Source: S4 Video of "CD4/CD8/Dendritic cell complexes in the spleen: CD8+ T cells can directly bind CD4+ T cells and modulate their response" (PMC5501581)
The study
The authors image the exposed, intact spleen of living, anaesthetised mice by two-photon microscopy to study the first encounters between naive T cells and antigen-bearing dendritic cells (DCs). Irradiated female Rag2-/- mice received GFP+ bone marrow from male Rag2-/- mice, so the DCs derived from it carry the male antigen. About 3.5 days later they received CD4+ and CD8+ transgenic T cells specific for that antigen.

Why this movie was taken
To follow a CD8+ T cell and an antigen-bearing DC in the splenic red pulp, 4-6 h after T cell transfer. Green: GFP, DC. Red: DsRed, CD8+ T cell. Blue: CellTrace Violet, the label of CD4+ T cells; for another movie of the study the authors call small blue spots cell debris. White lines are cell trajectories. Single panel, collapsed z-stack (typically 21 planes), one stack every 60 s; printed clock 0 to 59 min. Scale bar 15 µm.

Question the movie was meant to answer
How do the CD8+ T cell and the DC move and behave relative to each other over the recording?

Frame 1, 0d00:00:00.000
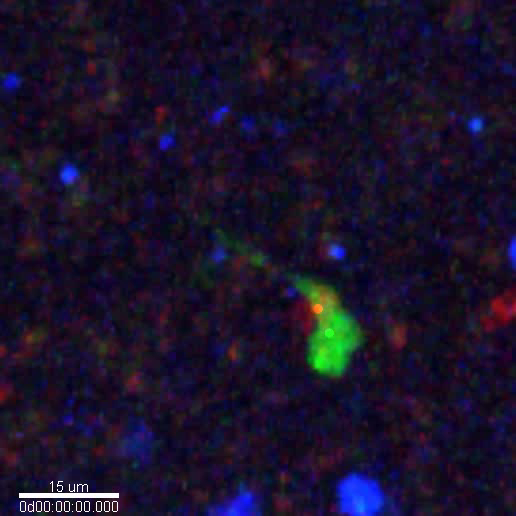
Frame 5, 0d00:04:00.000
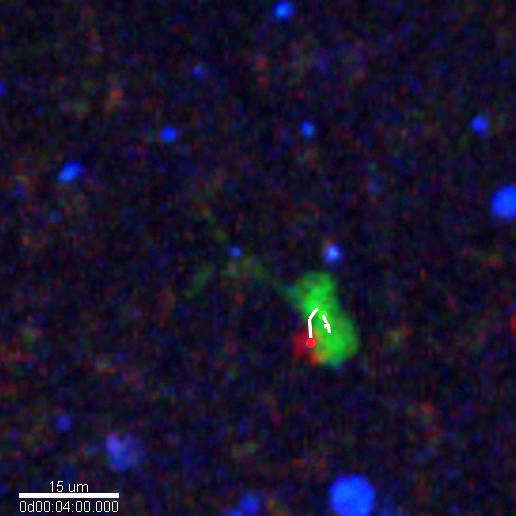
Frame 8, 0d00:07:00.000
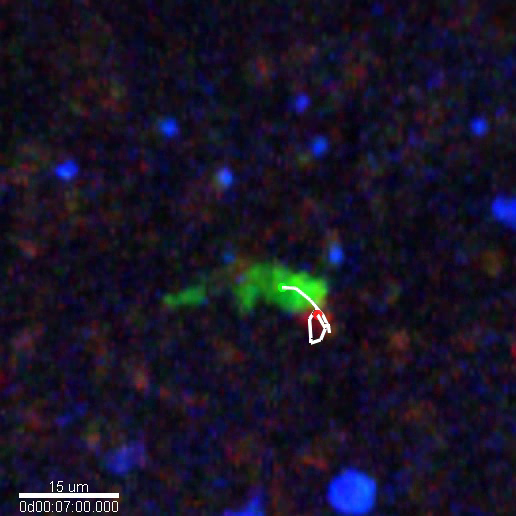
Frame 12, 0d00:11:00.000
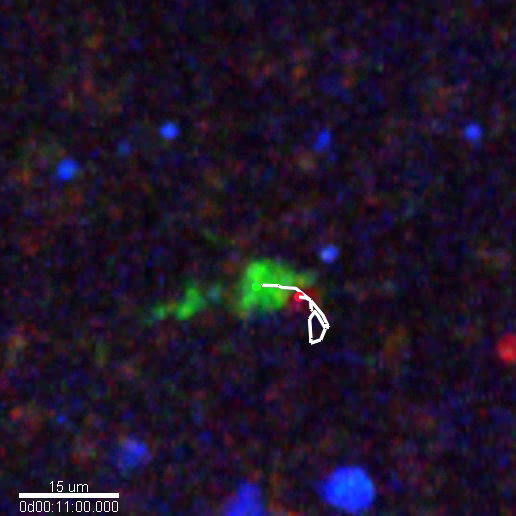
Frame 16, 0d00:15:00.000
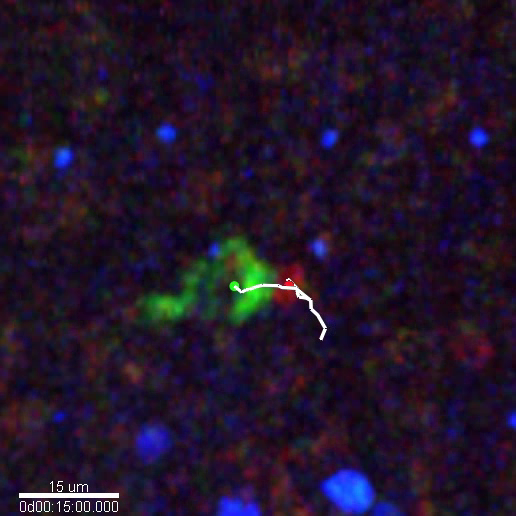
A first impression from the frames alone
Before or during each DC move, the T cell shifts from the future front to the future rear of the DC. Frames: at 0 min the T cell lies at the neck that leads to the future leading process. It then slides about 5 µm to the opposite end as the DC centre shifts the other way, and the DC then migrates with the T cell behind. At 49-54 min the T cell's track again runs opposite to the coming DC move, at roughly 1 µm/min both times, and it ends behind the DC after the DC reverses. Established knowledge: rearward cortical flow can carry surface-bound cargo to the back of migrating cells. Inference: DC cortical flow may sweep an attached T cell to the rear, so its position would report DC polarity. The DC could also simply slide past a T cell, or the T cell could crawl.

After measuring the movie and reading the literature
T cell ends up behind its moving DC
In one T cell–dendritic cell pair, the attached T cell shifted about 5 µm from the coming front towards the coming rear in 2 of 2 dendritic-cell moves, ahead of the move only once and nearly invisible after the second, and ordinary T cell crawling would explain this as well as anything.

What could not be tested comes first. Cortical flow was not imaged or blocked, and none of the three other movies opened shows a DC migrating with a bound CD8+ T cell. Everything below is one pair and two DC moves: left from about 5 min, and back to the right from about 52 min.

The T cell shifts from the coming front to the coming rear in 2 of 2 moves, but clearly ahead of the DC in only 1 of 2.

The first shift is solid. The red cell starts on the neck of the future leading process and reaches the opposite pole by 5 min. It moves 5.7 µm in 3 min, whereas in the 25 min when the DC barely translates it never exceeds 2.4 µm in 3 min. At frame 4 it has already moved while the DC's lower edge has hardly changed. Nearby debris moves less than 1 µm.

The second is weaker. Over frames 51-55 the red signal runs 5.1 µm left while the DC centroid moves right, so it is simultaneous. The red excess then sinks to the level of background specks, with up to eight brighter ones elsewhere. That the T cell ends behind the reversed DC rests mainly on the authors' track. Over the movie the T cell is behind the DC in 23 of 27 frames in which the DC moves; the four exceptions are the starts of the two moves. These frames are not independent.

What moves the T cell is inferred. It travels against the DC in the laboratory frame, so the DC is not just sliding past it. Its 1-2 µm/min is ordinary for CD8+ cells here, and the authors say that these cells roll on the DC. Own crawling plus a DC body that pours away is enough. Flow is possible but weakened: a right-hand process is present in frames 46-55 and in most frames from 32, yet the T cell stays beside it until frame 50, and surface beads need not follow cortical flow, at least in Dictyostelium. Retraction of the left process accompanies the second shift, so reshaping could also carry the contact. Against plain crawling, the direction matched twice, a one-in-four chance if random (inference).

The source reports rolling and joint migration from this movie, not the link to DC polarity (Figs 1, 3, 4). Nine searches found no report of that link. It is a modest lead that needs many pairs.

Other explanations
1. DC cortical or surface flow sweeps the T cell rearward (the reader's idea), about 15%; no flow was imaged. For: opposite to the DC in 2 of 2 moves, little T movement in the quiet period. Against: a right-hand process is detected above every control box in 10 of 10 frames from 46 to 55 and in most frames from 32, yet the T cell stays beside its base until frame 50. A process alone need not mean flow, so this only weakens the idea. Beads on detached Dictyostelium cells show no net displacement despite cortical flow, but beads on fibroblast lamellipodia do move rearward (PMC5299216, listing only).

2. Reshaping: the soma pours through a narrow neck and the retracting rear pulls the contact along, about 20%. For: in episode 2 the left process retracts over frames 50-54 as the T cell shifts left. Against: in episode 1 the T cell shifts before the rear retracts.

3. Tracking or focus error, about 10%, mainly frames 55-60, where red is near noise. It cannot explain frames 1-6.

4. Tissue drift: not supported; nearby debris moves 0.9 µm or less over the test intervals against T shifts of about 5 µm. One reference spot only.

5. The T cell directs DC polarity, the DC leaving the contact side: fits the 1 of 2 events in which the T cell goes first, not the other. Not separable from explanation 1; counted within it.

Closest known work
Nearest, PMC5501581 (source, read in passages): the same pair, T cell rolling on the DC and both migrating. What is left as new is only the front-to-rear direction and its timing with the two DC moves.

PMC6440485 (opened at keywords): DC-T cell contacts in lymphatic capillaries; long-lived contacts slow DC crawling. No T cell position relative to DC polarity in the passages returned.

PMC4629691 (opened at keywords): review of T cells scanning DC surfaces; supports self-crawling, mostly in lymph nodes.

PMC12849310 (opened at keywords): Dictyostelium cortical flow with no net displacement of surface beads; bears against the sweep, in another organism.

PMC5299216 (not opened, listing): retrograde bead movement on fibroblast lamellipodia; passive cargo, not a T cell.

PMC12456409 (not opened, listing): DC uropod contraction by RhoA; no attached T cell in the listing.

PMC2700268 (opened at keywords): CD8+ T cell/DC imaging in Toxoplasma infection; nothing on DC polarity in the passage returned.

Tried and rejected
Field drift: not supported by nearby debris; the large blue cell was no usable reference. Random jitter: rejected against the quiet period, frames 24-49. The DC merely sliding past a fixed T cell: rejected because the T cell moves oppositely in the laboratory frame. 'Before each DC move': rejected for the second move, which is simultaneous. Authors' track markers alone: replaced by masked red peaks, which agree up to frame 55 and are near noise afterwards. Repeat in S2, S5, S6: no translating DC with an attached CD8+ T cell. A colour-threshold green-marker finder was unreliable and not used.

